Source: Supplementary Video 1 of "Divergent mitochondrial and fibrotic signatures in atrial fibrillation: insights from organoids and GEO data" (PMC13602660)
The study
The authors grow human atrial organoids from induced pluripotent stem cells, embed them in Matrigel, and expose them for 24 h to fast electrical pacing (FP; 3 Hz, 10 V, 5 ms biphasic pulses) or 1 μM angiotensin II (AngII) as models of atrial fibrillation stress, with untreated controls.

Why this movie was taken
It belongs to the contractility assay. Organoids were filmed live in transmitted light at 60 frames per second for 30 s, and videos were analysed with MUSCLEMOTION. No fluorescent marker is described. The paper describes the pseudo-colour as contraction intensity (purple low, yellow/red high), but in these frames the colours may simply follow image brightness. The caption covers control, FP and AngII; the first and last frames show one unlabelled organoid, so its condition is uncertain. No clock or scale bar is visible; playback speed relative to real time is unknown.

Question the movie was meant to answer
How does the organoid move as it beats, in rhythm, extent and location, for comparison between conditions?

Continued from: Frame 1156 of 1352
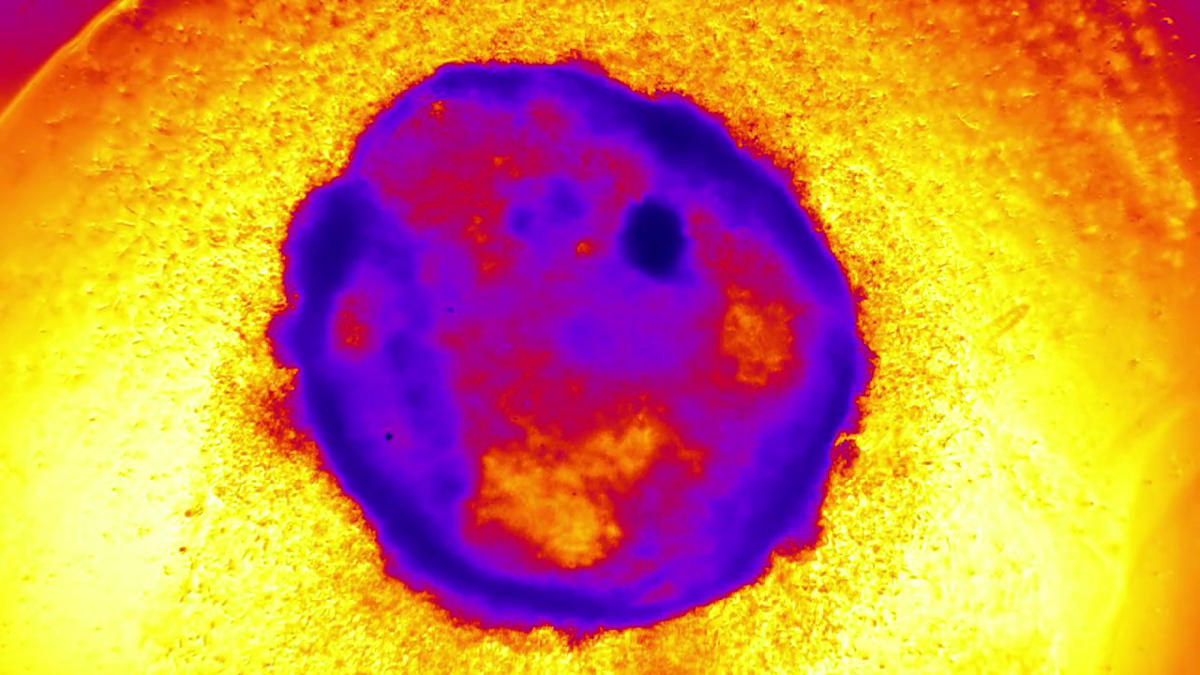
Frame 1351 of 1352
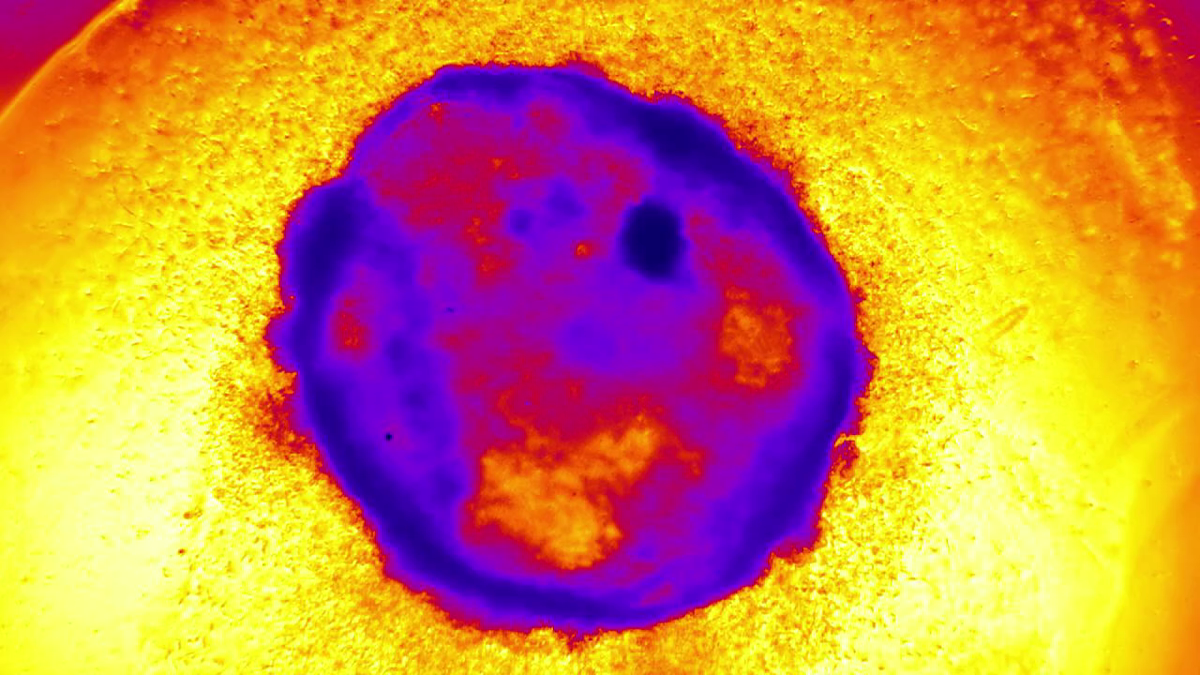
The organoid ends the movie as it began, with its muscle groups beating separately. The upper-left wall is still relaxed at frame 1324, is fully contracted at 1327, releases to its resting outline by about 1333–1336 and holds there to 1351, with a narrow band and a clear neighbouring patch. This is five cycles after the last sampled beat and 37 after the first observed onset, still about 35 frames apart.

Around that one beat the tissue near the top rim contracts at about frames 1315–1318, the lower-right wall at 1321 and 1345, the opposite wall at 1324–1327, and the wall beside the opaque spot at 1339. The lower-right wall is still relaxing in the last frames while the upper-left muscle rests.

Over the whole movie no group has stopped, captured a neighbour or clearly weakened, so each probably has its own stable pacemaker and sound calcium reuptake. What the organoid lacks is one shared rhythm. Calcium or voltage imaging would show whether excitation dies out between the groups. Fast pacing or angiotensin II could have caused such uncoupling, but uneven tissue formation could too, and the organoid's treatment is not labelled.

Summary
The organoid beats as at least six separate muscle groups, each at its own rate, and not as one coupled tissue. The strongest lies in the upper-left wall, where cardiomyocytes presumably fire together, release calcium, shorten by cross-bridge pulling and lengthen as calcium is pumped back. This wall is near its peak at frame 1, rests by frame 28, peaks again near frame 37, and repeats that shape at frames 280 and 946. It makes 38 beats after the opening one, about 35 frames apart. Each stroke pulls the rim inward by about 1.5% of the organoid's diameter, shortens in 3–4 frames, releases more slowly, and leaves about two thirds of the cycle at rest. Stroke and resting shape stay stable.

Smaller strokes, moving the rim by well under 0.5% of the diameter, occur elsewhere. The lower-right wall contracts about every 24 frames, the wall beside the opaque spot every 26–27, the opposite wall every 36, and the tissue between the upper-left wall and the top rim every 42–43. The lower-left rim twitches roughly every 19–20 frames, less regularly. Their timing relative to the upper-left beat drifts through the movie.

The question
The movie answers this for one organoid. Rhythm is regular within most groups but not shared: at 60 frames per second they run at about 1.7 (upper-left and opposite walls), 2.3, 2.5, 1.4 and roughly 3 Hz. If the file spans 30 s these rates are a quarter lower. Location is spread around the whole wall, but extent is dominated by the upper-left muscle, so one average motion trace would hide most of the desynchrony. Conditions cannot be compared from this movie alone, because it shows one unlabelled organoid and the colour follows transmitted light rather than contraction. In one companion movie, also unlabelled, most of the rim shares a single rhythm of about 43–44 frames; in the other, contractions are slow and irregular. Fragmented motion is what the caption attributes to fast pacing, which fits this organoid but does not prove its treatment.

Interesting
First, neighbouring muscle groups keep different rates for the whole movie without capturing one another. I am confident of the separate rhythms, because each has its own place and period, and less confident of the cause. Weak gap-junction coupling or stromal tissue between islands is the likely reason: in cultured cell chains, fibroblasts placed between cardiomyocytes slow conduction, and the synchrony they allow is sometimes lost (PMC3123623). Voltage or calcium imaging, then staining of the same organoid for troponin, connexins and collagen, would test it.

Second, as the upper-left wall pulls in, the top rim bulges outward, by about a quarter as much, and repeats this beat after beat. The movement is real, and contraction probably stretches neighbouring tissue or displaces internal fluid, so some work is lost deforming other parts of the wall. Strain mapping with beads in the gel, repeated under a myosin inhibitor, would test it.

Third, several unrelated rates running together argue against one external stimulus pacing the whole organoid during filming, and suggest several spontaneous pacemakers. Their source is unseen. Voltage mapping without stimulation, local ablation, and ivabradine to slow the pacemaker current could locate and characterise them.

